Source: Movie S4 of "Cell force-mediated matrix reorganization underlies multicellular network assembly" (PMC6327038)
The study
The authors culture human umbilical vein endothelial cells on natural gels (Matrigel) and on synthetic fibrous matrices, and ask how the physical properties of the matrix affect the behaviour of the cells. The synthetic matrix is a mat of electrospun dextran methacrylate (DexMA) fibres, suspended over 2 mm wells and coated with the adhesive peptide RGD so that cells can attach.

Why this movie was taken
It covers the first four hours after cells are seeded on the soft (1.5 kPa, 0.01 mg/ml LAP photoinitiator) control matrix, with no drug treatment. Three panels show the same field: left, F-actin in the cells (cyan, labelled with lifeAct-GFP); middle, the rhodamine-labelled fibres (magenta); right, the two merged. It is a confocal fluorescence time-lapse; the paper presents images as maximum projections unless stated otherwise. The printed clock runs from 00:00 to 04:00 (hours:minutes). There are about 25 distinct frames, so roughly 10 min apart. Scale bar 100 µm.

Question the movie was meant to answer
What do the cells and the fibres each do during the first four hours after seeding, and how, if at all, are the two related?

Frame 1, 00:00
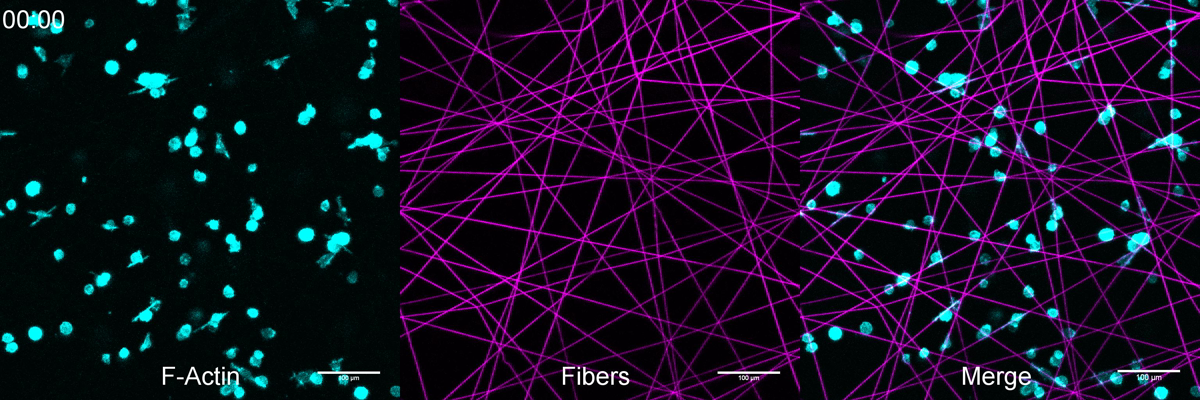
Human endothelial cells have just settled onto a suspended mesh that offers them adhesion only along thin fibres, where coated RGD peptide can bind their integrins. Normally, bound integrins cluster and connect to actin. Actin polymerisation then pushes protrusions along the adhesive surface, while myosin II pulls back on it through the adhesions. On soft fibres that pull could bend or gather the matrix, bringing in more ligand and perhaps transmitting force to neighbouring cells. The movie tests whether this happens as cells attach and spread, and whether fibre movement follows cell activity.

At this point most cells are still rounded, just under 20 µm across, as expected of cells recently detached and held round by cortical tension. A minority have begun to engage: several extend tapered or spiky actin processes, and in the merge many of these lie along fibres, so adhesion had probably started before the clock did. Some cells touch in pairs or small clumps, which may simply have landed together. Lifeact brightness in round cells partly reflects their thickness, so it is a poor measure of F-actin content. Nearly all fibres run straight, even beneath cells, with open gaps between them. Two exceptions are a loose, curved strand at the upper edge, and a short bend beside a small rounded cell near the lower edge, which could be a first pull or a fault in the mat. This is the baseline for any later pulling.

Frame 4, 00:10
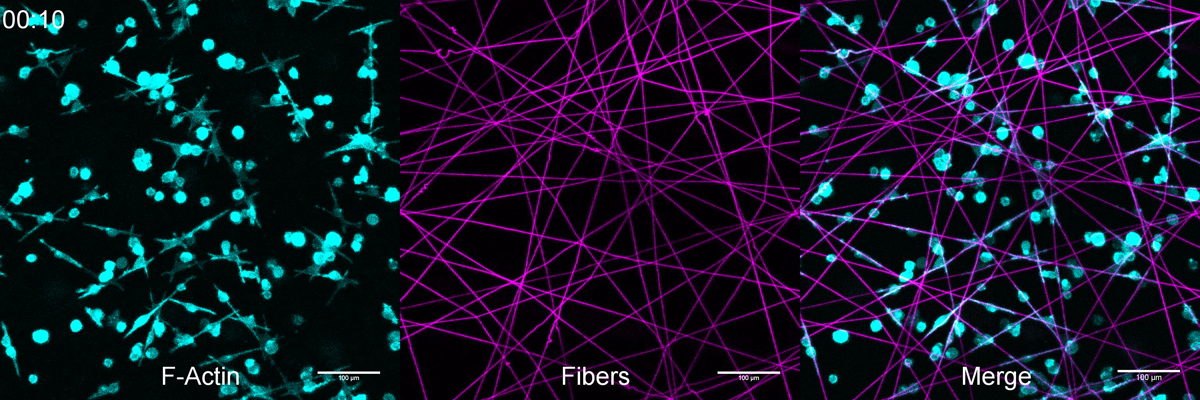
The endothelial cells have begun spreading in earnest, and the fibres dictate their shape. Many are now spindles, or stars with several arms tens of micrometres long, and the area covered by lifeact has about doubled. In the merge the arms overlie fibres, as expected if integrins bind RGD there and actin polymerises forward along each strand. A cell on one fibre probably becomes bipolar, while one at a crossing grows several arms. One small tapered cell has become a larger, many-armed cell almost in place, while a round neighbour has hardly changed, so engagement is uneven. The fainter lifeact in spread cells fits thinning. More round cells are also present, probably newly settled from suspension, some resting on or beside spread ones.

Most fibres remain straight, but a few show small kinks or bright knots, including two where spreading cells sit. The fibre that was bent beside a small cell near the lower edge is now bunched into a knot under that cell, which is still round. A cell may therefore gather fibre before it has visible arms. These may be the first local pulls by actomyosin, though a single interval cannot establish that. So far, spreading clearly outpaces matrix deformation.

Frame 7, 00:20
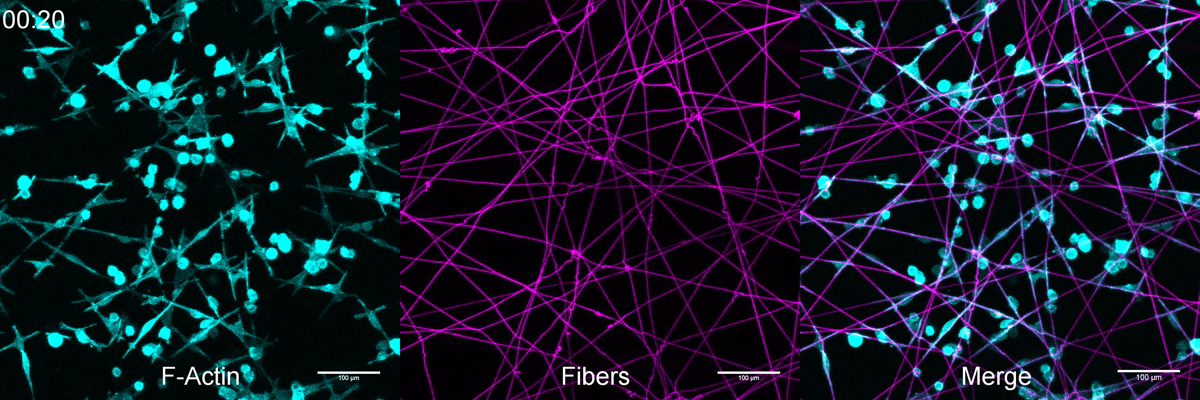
The endothelial cells are now probably pulling on the matrix as well as spreading over it, and the whole mesh responds. Several fibres that were straight ten minutes ago bend or kink, and some converge on bright knots. In the merge, two of the clearest knots lie under many-armed cells, one of them a star-shaped cell whose arms reach along several strands. This fits actomyosin drawing fibres inward through integrin adhesions, as protrusions gain enough grip to bear load. It also strengthens the earlier reading of the small kinks as first pulls.

Even fibres that still look straight have moved, by about 15 µm on average. The left and right sides of the mesh travel toward each other and toward the crowded lower centre, narrowing the field by roughly 7% in ten minutes. Stage drift would carry both sides the same way, so tension is probably being passed along fibres far beyond the cell that makes it. In other work, one endothelial cell on a soft mat of this kind displaced matrix up to 250 µm away [PMC10797481]. Without blocking myosin, cell traction remains an inference.

Spreading continues: more cells have long arms, and a spindle appears to bridge two star-shaped neighbours, although overlap along a shared fibre could look the same. Many cells are still round.

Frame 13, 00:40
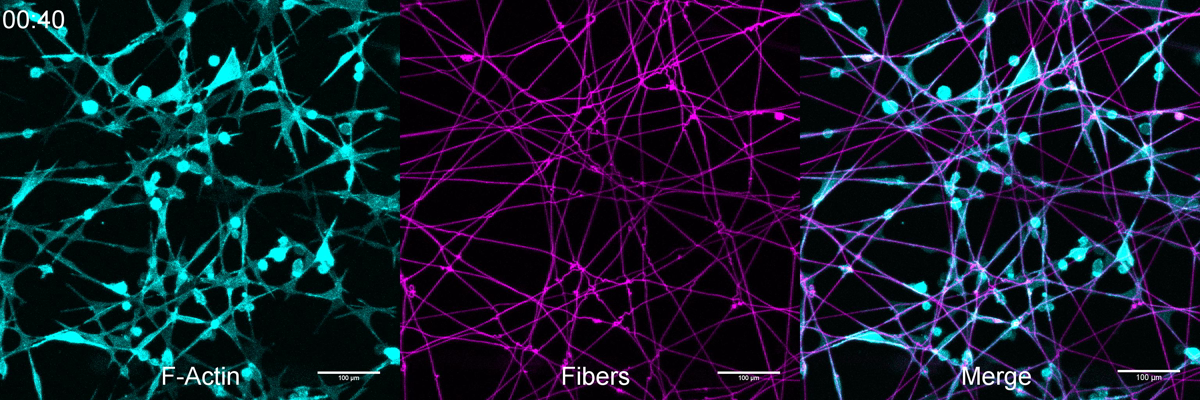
The endothelial cells are passing from separate, spreading cells to a connected, load-bearing web. Many round cells have flattened: in one short row, a cell that was still round has spread between its neighbours, and a string of small round cells has become a continuous strand. Between their arms, cells now span open gaps with thin sheets whose edges curve inward, as expected when a contractile cortex is held only at adhesions on the fibres. Arms of many neighbours meet, although lifeact cannot show whether they have formed junctions or merely overlap.

The matrix yields at two scales. Locally, earlier knots persist, new ones have appeared, mostly in the first ten minutes, and some strands between crowded central cells are wavy, probably slackened or buckled as fibre is drawn in. Some knots lie under compact cells, so long arms may not be needed to gather fibre. Across the field, the two sides of the mesh keep approaching each other, by about another 5%, though more slowly than in the previous ten minutes. Most long fibres stay nearly straight while they move, as taut strands would if carried inward by pulls at their crossings. Lasting knots favour sustained traction over passing jostling. Spreading and network-wide remodelling now run side by side.

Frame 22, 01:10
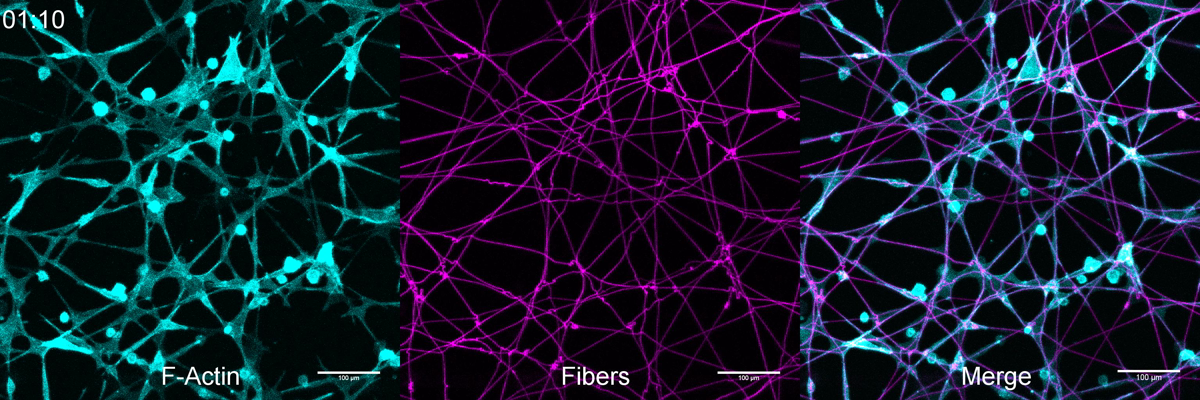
The endothelial cells now seem to be shifting from spreading to tightening the web they have built. Cell coverage has nearly stopped growing, and the drawing-together of the two sides of the mesh has stopped too. Many spiky arms have merged into smoother strands and thin sheets around rounded gaps, as expected when tension is shared across adhesions on several fibres. Strands of the matrix bow with them around these openings, so remodelling is now mainly a matter of rearranging the mesh locally.

One star-shaped cell on the right shows the link best: it first spreads a thin sheet between its arms, then in the last ten minutes draws into a compact, lifeact-bright body and shifts roughly 25 µm, while fibres gather into a bright knot beneath it. Actomyosin contraction probably drives this, though a neighbour's pull could contribute. Near the lower centre, some wavy strands have straightened, perhaps as cells take up slack.

A previously separate clump has joined the network through an actin-rich strand that appears by 01:00 and thickens along a fibre. Some cells remain round, and bare fibres stay mostly straight.

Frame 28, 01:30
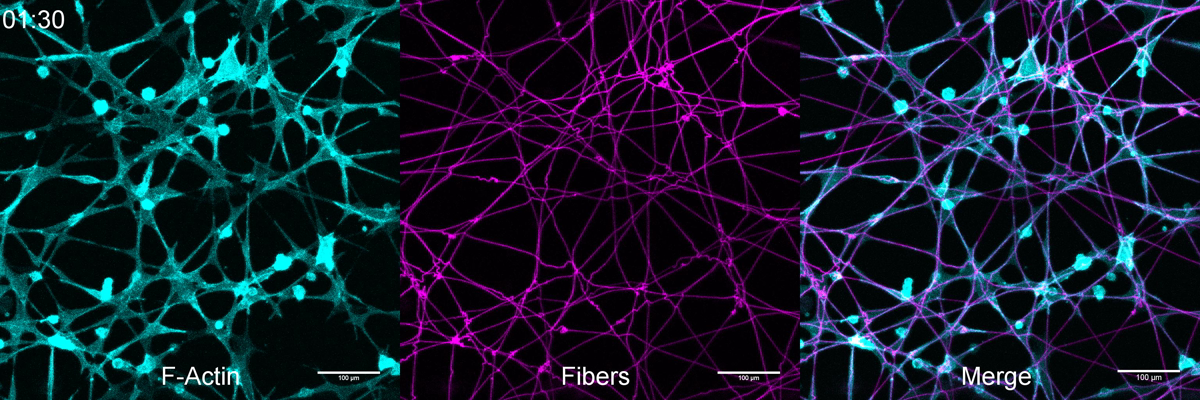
The connected endothelial web is now hauling parts of itself and the matrix together, and one earlier contraction partly lets go. The clearest new pull lies near the lower-left edge: by 01:20 an elongated, lifeact-bright cell has shortened to a compact body, while fibres beneath it gather into a bright, star-shaped knot, which persists. Over the same ten minutes the star-shaped cell on the right, which had just drawn compact, spreads its thin sheet again and the knot beneath it shrinks to about half its bright area. Two cells gathering fibre as they shorten, and one releasing it as it re-spreads, fit actomyosin traction on elastic strands that can come in pulses.

The lower-central cells and fibres also shift together about 15 µm leftward while upper-left cells barely move, so regional pull explains this better than stage drift. The lower-left contraction may contribute, but many cells could share the load.

More strands turn wavy near the contracting nodes, especially on the right, probably slackening as their ends draw closer. Left of centre, a strand is crimped beneath a spindle-shaped cell but runs on straight at both ends, so the cell has probably gathered fibre along its own length.

Recruitment continues: one round central cell has been replaced by thin actin along its fibres by 01:20, and another is becoming teardrop-shaped. Other round cells persist.

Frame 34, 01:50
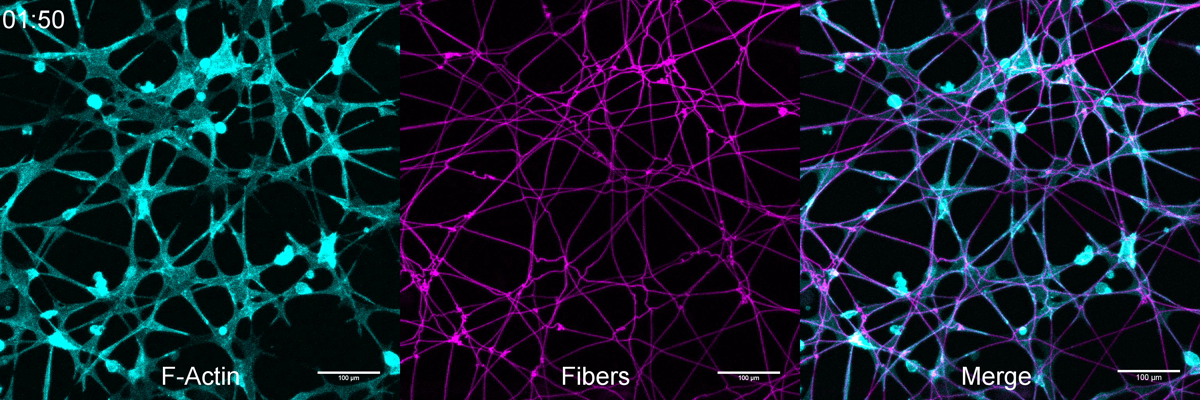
The endothelial web is still recruiting cells while its tension is redistributed, with no sudden collapse this time. The teardrop-shaped central cell flattens within ten minutes into thin arms along crossing fibres, leaving only a small body. To its left, a round cell loses its rounded outline against a star-shaped neighbour, and together they form a broader star. Both fit integrin engagement and actin-driven spreading, with thin cell arms bringing more strands under load.

The matrix responds unevenly. Around a thin central cell, a crossing already kinked at 01:30 draws further out of line and by 01:40 frames a small polygon, suggesting that even flat, lifeact-dim cells can pull. Near the top, the dense fibre knot becomes less compact and draws out, probably because neighbours pull against it, so gathered fibre can be partly released. Most other knots persist, as does the crimped strand beneath its spindle-shaped cell.

One round cell perched on the edge of a cell sheet becomes lobed by 01:50; this could be blebbing, early spreading or damage. Several others stay round.

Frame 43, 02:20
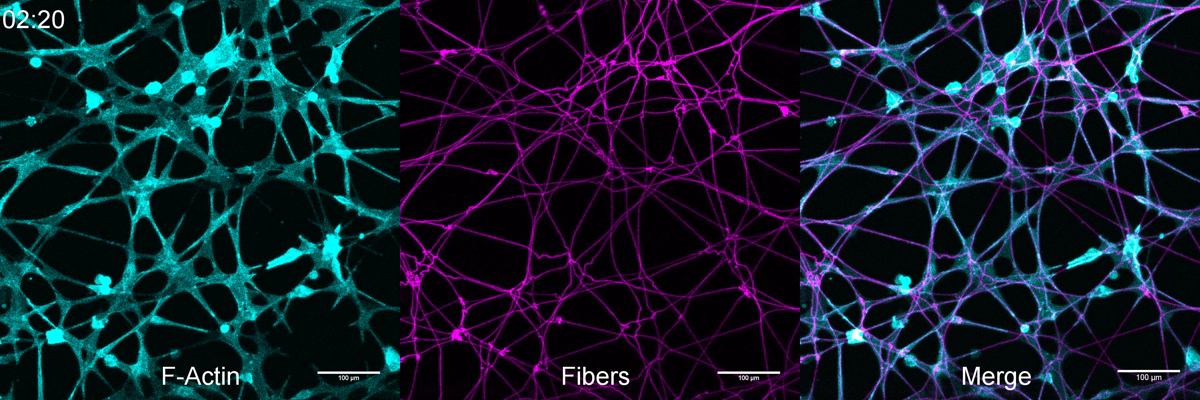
The endothelial web is still adding links while old ones persist, so it seems to be consolidating rather than collapsing. Above the central cell strand, short protrusions and a neighbour's tapered arm close a gap by 02:10, leaving one large, smooth-edged opening. Probably both cells extended actin along fibre until they met, but lifeact cannot show whether a junction formed.

Near the right edge, a compact, lifeact-bright cell sits on two fibres that are crimped beneath it. It pushes out short prongs at 02:00, pulls them back to a compact body about 35 µm long by 02:10, then elongates to about 65 µm by 02:20. As it lengthens, the crimped fibres run straight again. This is one of the clearest links so far: probably its adhesions held fibre bunched while it was compact, then moved apart along the strands and let them extend. Just below it, a round cell begins to flatten at 02:20 while a smaller one stays round.

At upper left, a long-round cell turns angular by 02:10 and grows short arms by 02:20, so late attachment continues. The lobed cell is smooth again by 02:10, which favours blebbing over damage.

Most fibre knots, including the lower-left one, stay put, fitting sustained tension. The crimped strand bunches into a shorter knot beneath its spindle-shaped cell.

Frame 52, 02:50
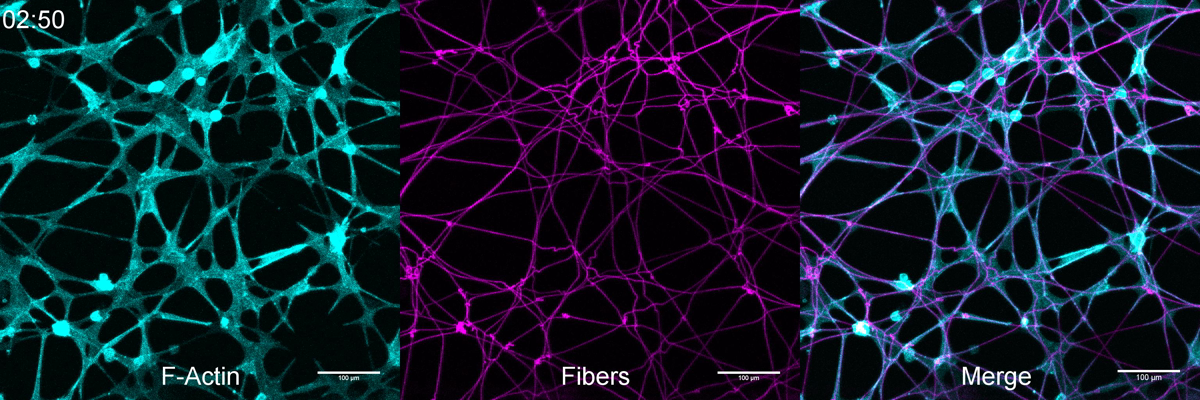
The endothelial web is still gaining links, and its newest recruit does so quickly. The thick spindle near the right edge extends away from its star-shaped neighbour, lengthening from about 65 to 100 µm in ten minutes, and by 02:30 reaches the strand opposite with two slender prongs. Two thin fibres converge along just this path, so the prongs probably follow one each. The bridge is still there at 02:50. Its direction favours active extension along fibre over simple pulling by the star. Once both ends are held, actomyosin tension probably keeps it straight.

A smaller crossing is less direct. Along the lower edge of the upper-central opening, a short actin-rich protrusion loses contact with the thin cell facing it at 02:30, then lengthens over the gap by 02:40 and forms a continuous strand by 02:50. Above it, a finger from a cell cluster branches into a small star and meets neighbouring arms, subdividing an opening.

The fibre knots persist. The lower-left knot and its bright cell move about 10 µm, but most of the field moves a similar amount the same way, so this adds little about their coupling. Strands among the crowded upper cells look more kinked, probably from continued slackening. Below the spindle, both lingering round cells flatten by 02:50, while several others stay round.

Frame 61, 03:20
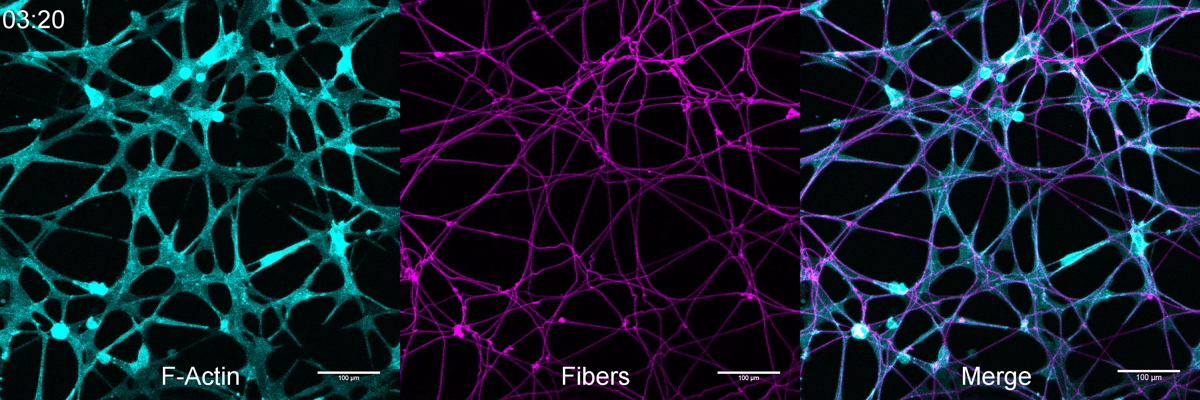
The endothelial web holds its overall shape while individual cells still test and revise their links. Most strands, rounded openings and fibre knots persist, and the fibres now move only a few micrometres between frames, so cell pull and matrix resistance are probably close to balance.

One lobed, lifeact-bright cell on the lower-left edge of a large opening is compact until 03:00, then draws out along the adjoining strand, forming a tapered tail by 03:20. At upper right, a cell that had stayed round on a junction flattens into the web from 03:10, so a long wait does not mean a cell cannot spread. Both probably found adhesive fibre or a neighbour's surface to spread along.

The actin strand completed by 02:50 along the upper-central opening is still continuous. Below it, an arm in the gap left of the central strand does not get across. Its bright actin covers less than half of the roughly 95 µm fibre ahead, and it advances and withdraws, from about 45 µm at 02:50 to 20-25 µm at 03:20, with only a faint thread beyond. Weak adhesion toward the tip could let actin withdraw even where fibre is present. In contrast, the right-hand spindle still bridges its opening, with its forked end intact.

The lower-left knot stays beneath its bright cell, fitting sustained traction. Several other upper cells remain round.

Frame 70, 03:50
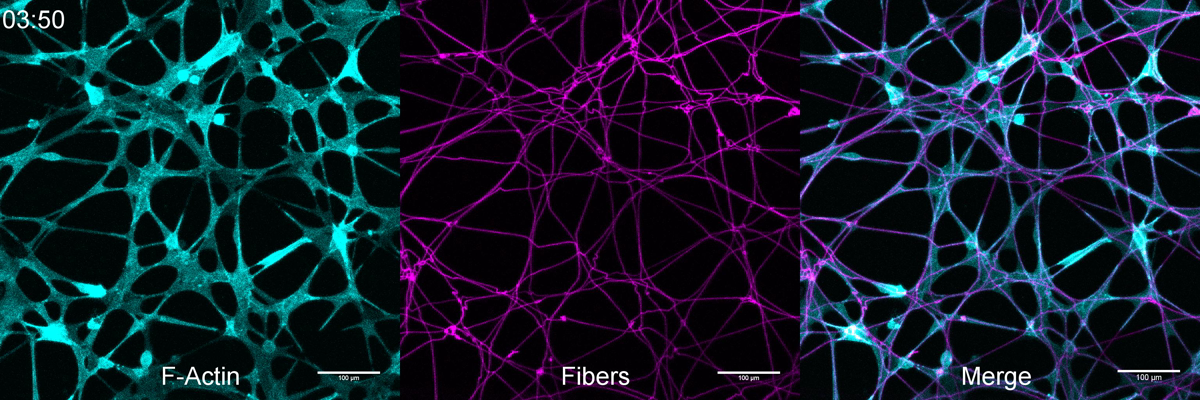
The endothelial web keeps its layout, but its cells are still changing the balance between spreading and pulling. The clearest turn is at the lower-left knot. The bright cell that has sat compact there stays round until 03:30, then within ten minutes pushes out pointed arms, and by 03:50 it is a broad star. The fibres beneath it look less tightly bunched by the end. Probably its protrusions found new adhesions, spreading its pull over more strands or relaxing it so the elastic matrix could recoil. This resembles the partial release under the right-hand star at 01:20 and weakens my idea of simply sustained traction there.

Links are built and repaired along bare fibre. In the upper-central opening, actin grows from both ends of one spanning fibre and the two processes meet by 03:40. The left-hand arm that stopped just short of the central cell column is met by a short actin protrusion from the column by 03:40, and the strand is continuous by 03:50. The arm in the gap left of the central strand lengthens again along its faint thread, so that withdrawal was reversible, but it still does not cross. At upper right, a spread cell beside a rounded opening draws in and brightens. The right-hand bridge holds, and most other knots persist.

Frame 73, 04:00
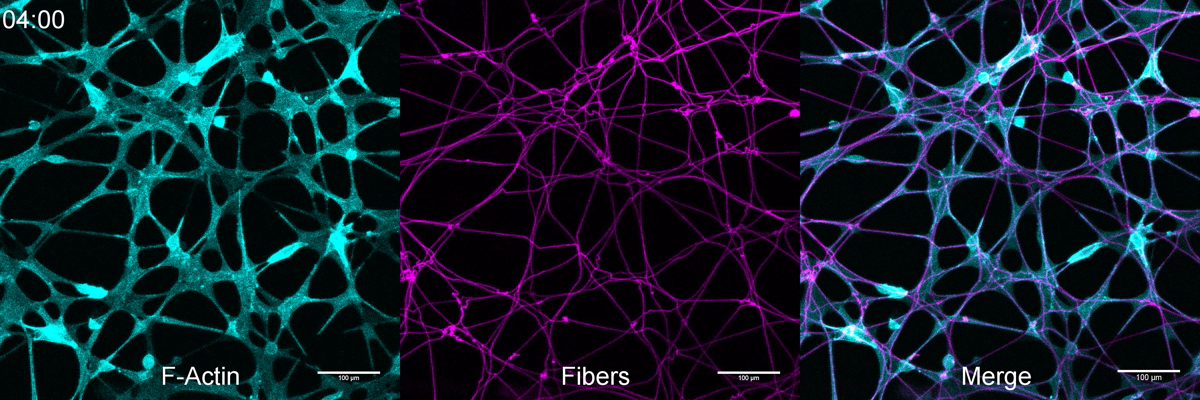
The endothelial web ends the four hours stable overall, but two cells draw in sharply within this interval. The spindle bridging the right-hand opening shortens its bright body from about 100 to 65 µm, toward the star-shaped neighbour's side. Its far link is thinned rather than lost: two slender prongs still lie on the two fibres that cross the opening and reach the strand opposite. A fibre beneath the body, straight at 03:50, is now crimped, and fibres around it shift several micrometres toward the cell from both ends. That inward pattern fits actomyosin contraction better than a simple release of the far end. It also reverses what happened when this cell elongated and its crimped fibres straightened.

At upper right, a cell beside a rounded opening, already drawing in since 03:30, shrinks to a bright body and loses the thin sheet beside it, leaving fibre largely bare. The strands above it part and run straighter while a knot remains at its base. Probably its upper adhesions failed and those strands recoiled, though it could also be detaching or preparing to divide.

Most strands, kinks and fibre knots persist; the lower-left knot loosens a little more under its still-spread cell. Across the movie, cells spread along fibres first; bending and gathering followed beside them, suggesting cell-driven remodelling, though only blocking contractility would prove it.

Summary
Endothelial cells grip RGD-coated fibres, probably through integrins, extend actin along them and apparently pull with actomyosin. Because the strands are soft and suspended, that pull can bend, gather and slacken them, changing the scaffold for neighbouring cells.

At 00:00 most cells are round and nearly all fibres straight. By 00:10 many cells are spindles or stars aligned with fibres. Small kinks appear at 00:10, and clearer knots under engaged cells by 00:20. Between 00:10 and 00:40 the whole mesh is also drawn together: its two sides approach by roughly 12%, while most long fibres stay straight. By 00:40 cell arms meet and thin sheets span gaps. Between 01:00 and 01:20 individual cells draw compact as fibre gathers beneath them, and by 01:30 the lower-central cells and fibres shift together. By 01:50 the web has rounded openings, with many bowed fibres following the cell strands. From then to 04:00 its layout largely holds, although late cells spread, links form and lapse, and some gathered fibre loosens.

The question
The cells attach, spread along fibres and join into a multicellular web. Lifeact coverage rises from about 10% to 32% of the field by 00:40 and then only slowly, to about 37%. The fibres change from straight and open to locally kinked, bowed and gathered, and are drawn inward as a mesh. The two are related in both directions: fibres guide early cell shape (00:10), and deformation then appears where cells have engaged (00:10–00:40). Coupled events strengthen the link: fibre gathers as cells compact (01:10, 01:20) and loosens as cells re-spread (01:20, 03:40).

The movie answers clearly what each does and that they are associated in place and time. It answers only partly whether cells cause the remodelling, having no contractility block or cell-free region. In the paper's companion movie on a stiff (16.7 kPa) mat, cells spread widely over the same period while the fibres hold their layout, so deformation needs a compliant matrix and is not an imaging effect. In fibroblasts on related synthetic fibre matrices, blebbistatin abolished matrix deformation [PMC6414652], which fits a myosin drive here. Lifeact cannot show whether cells formed true junctions.

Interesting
First, one cell makes a reversible cycle. Near the right edge, two fibres are crimped under a compact cell until 02:10, straighten as it elongates along them to about 100 µm by 02:30, and one crimps again as it shortens to 65 µm by 04:00, when nearby fibres move toward it from both ends. The lower-left cell (compact by 01:20, re-spread by 03:50) and the right-hand star (compact at 01:10, re-spread by 01:20) behave alike. This could reflect pulses of RhoA–myosin activity or sudden adhesion changes. I am confident of the shape and fibre changes, not the mechanism. Test with a RhoA biosensor and paxillin imaging, with and without blebbistatin.

Second, the field-wide drawing-in comes early, fastest at 00:10–00:20, before most cells touch. Force may therefore travel along fibres between cells before they meet. Isolated endothelial cells on softer mats of this kind stayed largely unspread for four hours while recruiting fibres [PMC10797481], whereas here many spread within 40 minutes, so neighbours or the somewhat stiffer fibres may help. Confidence is high for the movement, low for the explanation. Test by varying cell density on one stiffness, with fibre-bound beads.

Third, many strands stay wavy while some crimps and knots undo, so remodelling may mix elastic recoil with lasting slack or fibre sticking. I found no clear fibre break. Confidence is moderate, since cells still hold most fibres. Test by lysing cells at several times and measuring recovery.

